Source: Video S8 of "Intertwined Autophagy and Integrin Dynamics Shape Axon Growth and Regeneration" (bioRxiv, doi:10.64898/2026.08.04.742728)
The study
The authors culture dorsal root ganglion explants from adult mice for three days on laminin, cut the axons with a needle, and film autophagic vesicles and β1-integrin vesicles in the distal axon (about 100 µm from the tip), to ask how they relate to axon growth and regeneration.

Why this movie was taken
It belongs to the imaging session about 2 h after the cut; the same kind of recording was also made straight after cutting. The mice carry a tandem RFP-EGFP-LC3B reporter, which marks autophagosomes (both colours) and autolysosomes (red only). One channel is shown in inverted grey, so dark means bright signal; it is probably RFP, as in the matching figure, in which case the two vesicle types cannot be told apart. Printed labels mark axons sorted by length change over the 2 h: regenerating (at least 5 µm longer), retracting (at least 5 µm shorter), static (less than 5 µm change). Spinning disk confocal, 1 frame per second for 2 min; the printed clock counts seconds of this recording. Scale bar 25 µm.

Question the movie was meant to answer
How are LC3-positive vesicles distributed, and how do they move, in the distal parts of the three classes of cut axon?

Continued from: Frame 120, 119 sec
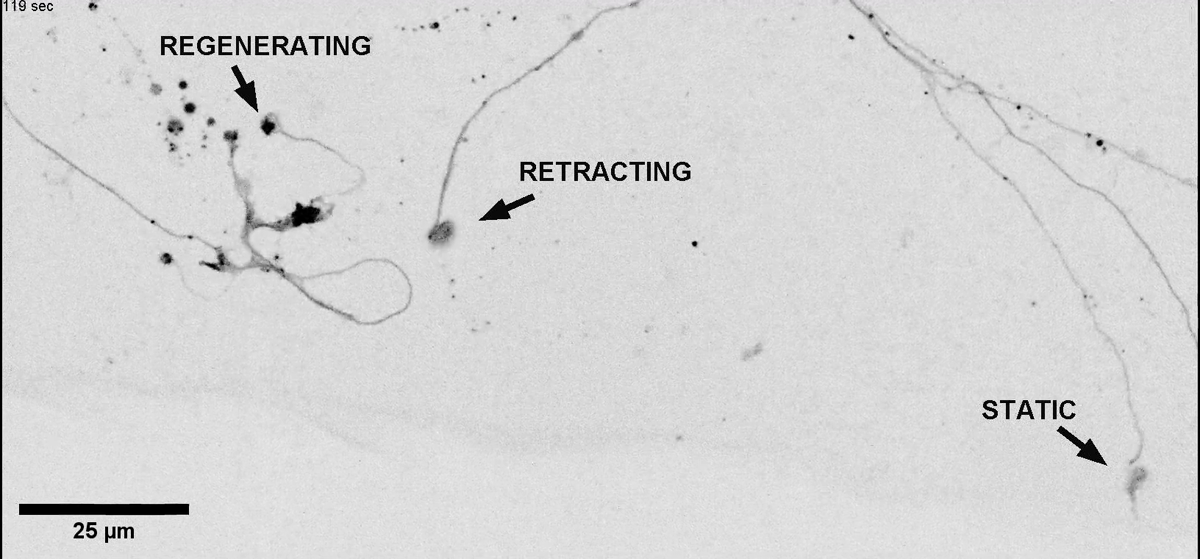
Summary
Cut sensory axons rebuild their tips, and LC3 marks autophagic vesicles plus a faint soluble pool in these tips. All three classes remodelled locally over two minutes, but no labelled tip measurably advanced or withdrew, so the classes reflect the longer observation.

LC3 vesicles moved in all three. In the regenerating axon, one vesicle ran outward from the entering shaft, through the branch point and round the loop, about 55 µm in 51 s (2–53 s, 1.1 µm/s). In the retracting axon, one punctum left toward the soma (23–38 s, 0.5–0.7 µm/s), and another moved toward the bulb and came back (93–117 s). In the static axon, one ran 6–7 µm toward the soma (0–10 s, 0.7 µm/s), then wavered. Most other clear shaft puncta moved little.

The regenerating endings kept dense LC3-rich cores while pale margins changed around them (70, 83–108 s), probably through actin-driven probing. The retraction bulb cycled between round and lopsided (33, 48, 63, 83–93, 108 s) as its spots rearranged without visible export. The static ending grew a spur (63 s) that filled into a hooked lobe by 117 s.

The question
Partly answered. LC3 signal was heaviest in several regenerating endings, mottled within the retraction bulb, and sparse to diffuse in the static ending. Movement was outward and processive in the regenerating arbor, bidirectional in the retracting shaft 20–30 µm behind its bulb, and initially toward the soma in the static shaft; within the bulb, spots only rearranged. The outward direction rests on the shaft at the field's edge being the soma side; the recording made straight after the cut shows the same shaft leading to the cut tip. Class differences are not established: each class has one labelled example with one or two trackable vesicles, thick endings hold more soluble reporter, and compression freezes faint detail after about 30 s, so later stillness is weak evidence. With one channel, autophagosomes and autolysosomes cannot be separated, and no link to growth can be tested.

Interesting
1. An LC3 vesicle ran outward into the regenerating arbor without a clear reversal, opposite to the usual soma-directed route of axonal autophagosomes. It may be kinesin-carried and supply membrane or degradative capacity to the new arbor. Confidence is high for the run, low for its role. Two-colour tracking with a lysosome marker, and kinesin-1 inhibition, could test it.

2. The retraction bulb changed shape repeatedly and released no visible vesicle, while transport continued in the shaft behind it. Its microtubules may be disorganised locally, with cortical contractility or swelling stirring trapped vesicles. Confidence is high for the shape changes, low for the cause. EB3 comets, membrane and actin markers, with blebbistatin or osmotic shifts, would separate these.

3. The static ending's neck punctum crept about 1.5 µm toward the ending (60–95 s) and faded, as a dark punctum appeared inside the ending (94–108 s). Vesicles may be delivered into a stalled tip, but defocus or coincidence could look the same. Confidence is low. Photoactivated LC3 in fast z-stacks would test this.

